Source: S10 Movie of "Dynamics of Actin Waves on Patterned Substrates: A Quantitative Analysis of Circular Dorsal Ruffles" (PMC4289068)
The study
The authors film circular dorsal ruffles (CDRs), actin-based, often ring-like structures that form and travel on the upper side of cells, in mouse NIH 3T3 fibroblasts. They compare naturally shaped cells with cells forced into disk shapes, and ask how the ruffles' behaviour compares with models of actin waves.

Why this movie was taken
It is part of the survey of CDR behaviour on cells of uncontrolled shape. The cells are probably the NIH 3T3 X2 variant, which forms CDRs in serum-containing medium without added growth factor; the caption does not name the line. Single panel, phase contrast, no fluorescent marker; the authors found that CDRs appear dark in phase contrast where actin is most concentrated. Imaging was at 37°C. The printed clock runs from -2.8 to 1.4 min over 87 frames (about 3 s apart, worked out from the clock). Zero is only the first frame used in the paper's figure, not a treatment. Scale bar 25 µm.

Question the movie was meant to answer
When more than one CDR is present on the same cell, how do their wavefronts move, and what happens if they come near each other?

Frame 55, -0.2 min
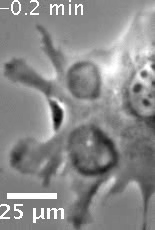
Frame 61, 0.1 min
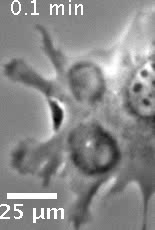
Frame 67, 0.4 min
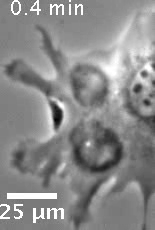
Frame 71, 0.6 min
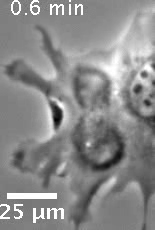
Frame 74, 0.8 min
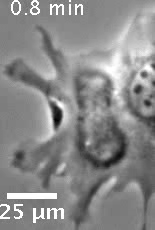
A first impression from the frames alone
An inner arm of dark contrast grows from the lower rim, crosses the interior to the bright body and encloses a pale lobe. Seen: from about 0.0-0.1 min the thick nucleus-facing band bends inward like a hook. By 0.5-0.7 min a thin dark arc runs from that rim to the bright body and cuts off a pale lobe next to the lower protrusions. It has mostly dissolved by 0.8-0.9 min. The notes call this only a diffuse inward spread. It appears just as the facing rim above it breaks up. Inference: the rim's free end may be curling inward like a spiral tip, or the ruffle may be pinching off a smaller closed ring. A curling free end would favour excitable dynamics over simple bistable fusion, the distinction the notes leave open. A membrane fold or actin left uncleared behind the front could look the same.

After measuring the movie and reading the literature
Dark inner arc is mostly leftover ruffle contrast
As two ring-shaped ruffles on one fibroblast meet, a dark arc seems to grow across one ring, but most of it was already dark and its surroundings brightened; only its last 1-3 µm truly darkened, which is too little to show a curling wave tip or a ring pinching off.

Two circular dorsal ruffles expand on one fibroblast. Their facing rims disappear and the remaining outlines join. The first reader saw a dark arm grow across the lower ruffle to a bright body and suggested a curling wave tip or a pinched-off ring. Everything below concerns one arc in one cell.

The arc is real as a contrast pattern. It survives averaging over frames 67-72 and is deeper than 98% of random strips in the same ring, although its line was drawn after seeing it. Drift is not responsible.

Growth is only weakly supported. Comparing frames 61-66 with 67-72, four of seven stretches along the arc brighten or stay flat. The first 2 µm darken where the rim is moving and broadening. The last 1 µm darkens by 19 grey levels and the stretch before it by 5. The middle was darkest near frame 40, when the expanding rim crossed it, and a weak ridge at 10-12 µm was present from frames 50-55. The pale lobe also came first.

Between 4 and 8 µm both flanks clear, which makes the strip stand out. Beyond 10 µm they hardly change, so clearing cannot explain the tip. That is the main measurement against my reading. The tip could be a short inward excursion. Its apparent advance, however, depends on the threshold, a compression refresh seems to follow at frame 73, the bright body dims, and the nearby rim begins to move inward.

Inner boundaries that truly move were seen by eye in four of five other movies: S7, S9, S11 and S12. In S11 and S12 the same intensity measurement found falls of 105 and 68 grey levels, compared with 17 here; contrast differs between movies, so this is only a rough comparison. None of the five showed a comparable collision, so the post-collision arc remains a single event.

The source paper reports annihilation and fusion in this cell and prints small stills, without describing the arc. It notes partial rim decay in another cell, and its actin overlay of other cells includes a ring with diffuse actin at a broken rim. A later model reproduces fusion of colliding fronts.

Seen: a transient, partly pre-existing arc whose end darkens late. Untested: actin content, membrane height and cause. I favour leftover ruffle contrast at about 60%. The arc does not help choose between excitable and bistable dynamics. Filming actin and membrane height through new collisions would decide. Interest is low.

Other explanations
1) Membrane sheet folding inward as the facing rim collapses, about 17%. For: the rim widens into a broad patch in frames 66-69; the first 2 µm darken; the upper ruffle's facing rim also broadens inward. Against: no advancing edge along the middle. Untested: height.
2) Free end curling inward, about 10%. For: the tip bin darkens by 19 with steady flanks, over roughly 18 s and 1.8 µm at one threshold; a moving inner boundary near a broken rim is seen in the spiralling S7 cell, about frames 583-607. Against: the middle does not darken, the step depends on threshold, no rotation, and it fades.
3) Pinching off a closed ring, about 3%. For: real division or pinching occurs in S7, S9 and S12. Against: never rim-level darkness here; one large ring results.
4) Compression or body halo alone, about 5%. For: jump at frame 73; body dims. Against: the ridge survives averaging over 67-72 and over 73-76.
About 5% left for organelles or other causes.

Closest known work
Nearest: PMC4289068 (opened, source). Same cell and event; annihilation then fusion reported, partial decay of a rim reported in another cell, spirals in another. Left as new: only the description of a transient arc in one ruffle, with no established mechanism.
PMC5481797 (opened, passages): CDR model in which colliding circular fronts fuse into one closed front; spirals and break-up in another regime. No inner arc in the passages read; membrane deformation omitted.
PMC7616836 (opened, passages): Dictyostelium cups split, fuse and fade; CDRs treated as large shallow cups. No such arc in the passages read.
PMC5902610 (opened, passages): CDR waves as excitable; nothing relevant on collision found.
PMC2851664, PMC3669376, PMC3080874: not opened.

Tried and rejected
My first draft said the flanks brighten more than the arc in general; the full table shows that for the 4-8 µm stretch only, so it is narrowed. Ridge filter (a check failed on a library argument): a mesh of weak interior ridges, not decisive. Polar images and kymographs: a persistent band above the lobe, no clear sweeping tip. Positive control: intensity along lines crossed by moving inner boundaries fell from 165 to 60 in S11 (0.7 of the line, frames 74-82) and 166 to 98 in S12 (mid-line, frames 200-212), against 91 to 74 in the main movie (0.85 of the line, frames 64-72). Contrast differs between movies, so this is qualitative; the tip-length score itself worked poorly in S11 and S12, reaching 12.5 µm in only two S12 frames and 4 µm in S11, so it is not validated. Scale-bar detection failed in S11. Random-strip test supports the arc as real, with hand placement favouring it.

